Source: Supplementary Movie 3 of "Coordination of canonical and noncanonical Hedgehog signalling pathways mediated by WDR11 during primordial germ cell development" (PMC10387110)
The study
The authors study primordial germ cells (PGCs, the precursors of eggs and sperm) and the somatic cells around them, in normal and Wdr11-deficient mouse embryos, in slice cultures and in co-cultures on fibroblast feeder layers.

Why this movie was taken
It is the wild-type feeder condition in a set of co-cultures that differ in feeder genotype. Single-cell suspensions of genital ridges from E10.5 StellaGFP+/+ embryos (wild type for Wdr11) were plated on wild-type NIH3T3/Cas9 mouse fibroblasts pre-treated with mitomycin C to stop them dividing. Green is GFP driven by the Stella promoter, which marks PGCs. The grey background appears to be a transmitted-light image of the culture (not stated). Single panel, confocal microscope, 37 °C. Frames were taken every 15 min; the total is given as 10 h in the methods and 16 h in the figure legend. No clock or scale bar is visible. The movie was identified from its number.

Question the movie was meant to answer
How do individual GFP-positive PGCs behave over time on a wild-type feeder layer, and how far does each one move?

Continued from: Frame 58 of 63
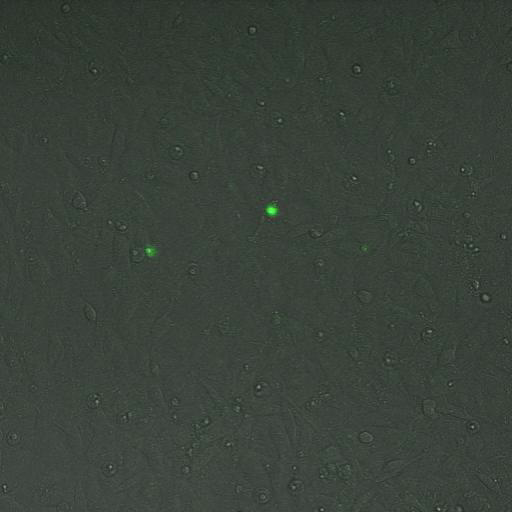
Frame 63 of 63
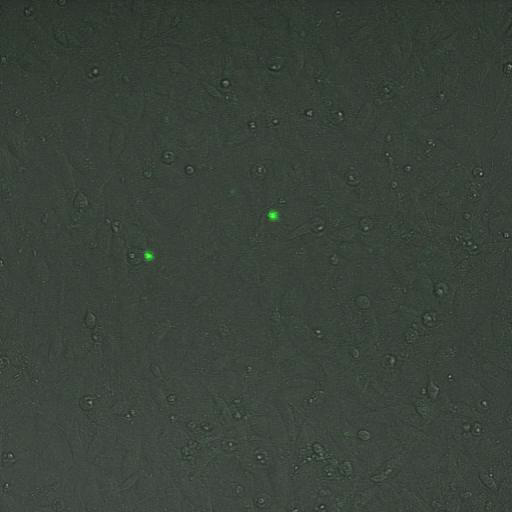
The right PGC's reporter is now lost from view: its faint spot halves again in the first 15 minutes and is then hardly distinguishable from background for at least the last half hour, while the other two PGCs stay clearly GFP-positive. After the long decline, cell death with GFP leakage is now somewhat more likely than a focus change, but neither is proven. A GFP-negative round body appears about two diameters away; it could be the same cell, detached, or an unrelated loose one.

The other two make only small moves of about a third of a diameter, the left mostly in the first 45 minutes, the central in the last 30. That timing argues against shared drift. The left PGC's neighbouring GFP-negative body travels about as far in much the same direction, so that pair was probably carried together by the feeder or is loosely adherent; the central cell's late step may be a brief burst of its own. The grains beside the central PGC separate from it, supporting debris rather than a protrusion.

Over roughly 15.5 hours, wild-type feeders kept two PGCs GFP-positive and permitted intermittent, cell-specific displacement. The left PGC travelled the longer path, yet the central one ended at least as far from its start, about two diameters. No shared direction or lasting PGC front was seen, and three cells are too few to represent the condition.

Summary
In mouse embryos, migrating primordial germ cells (PGCs) keep a mostly rounded body and extend actin-rich protrusions (PMC12998503), while somatic neighbours supply survival, motility and guidance signals such as KIT ligand (PMC3188585) and CXCL12; fibroblasts replace those neighbours here. Three widely separated Stella-GFP-positive PGCs began round and nearly still. The left PGC set off at about 1.5–2.5 h, held roughly one heading until about 3.5 h, then turned by about a right angle and stalled before 5 h. From about 7.5 h it moved in bursts that reversed or turned, and gained almost nothing more. The central PGC rocked for the first five hours or so, then took small steps that added up to a slow, gently bending displacement. The right PGC moved least; its GFP dropped by almost half at about 10 h, faded further after about 13 h and was lost from view in about the last half hour. Loose GFP-negative bodies often jumped farther, suggesting that the PGCs were better held. Crawling is probable for the left PGC and plausible for the central one, but no lasting front was seen and feeder movement could contribute.

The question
The movie answers this partly. The left PGC ended about two diameters from its start, but was already that far by 4h15 and finished only about a quarter of a diameter from where it stood at 4h45 (frames 18, 20, 63). The central PGC also ended slightly over two diameters away (frames 1, 63). Smoothed to remove jitter, the left path was about seven diameters long and the central one under four. The right PGC had moved just over one diameter by 12h30 (frame 51) and cannot be followed to the end. Field drift stayed under about one diameter, there is no scale for true distances, and three cells cannot represent wild-type feeders.

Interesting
First, two PGCs reached similar net distances differently: the left by bursts, turns and returns, the central by a slow, more persistent path. This could mean different polarity stability or adhesion, or feeder carriage. A thin GFP-negative process at the central PGC's edge late on is probably a feeder edge, but could be a protrusion too thin to show GFP. I am fairly sure of the paths, unsure of the cause. Membrane and F-actin reporters in PGCs, with labelled feeders, would test it.

Second, the right PGC, smallest and dimmest at the start, lost its signal while the others stayed GFP-positive. Death is somewhat likelier than leaving focus. In the companion movie on Wdr11-knockout feeders, two of three PGCs also faded to faint traces while one stayed bright, so such fading is not confined to this culture; one movie each cannot compare rates. Z-stacks with a viability dye or caspase reporter would decide, and would show whether starting GFP predicts survival.

Third, a GFP-negative round body appeared against the left PGC at 12h45, as it made a large step, and was still close at the end, shifting with it over the last hour. It may be a ridge somatic cell that adheres or signals, or simply a loose cell that pushed it. I am unsure. Labelled somatic cells, compared with beads or purified PGCs alone, would test it.

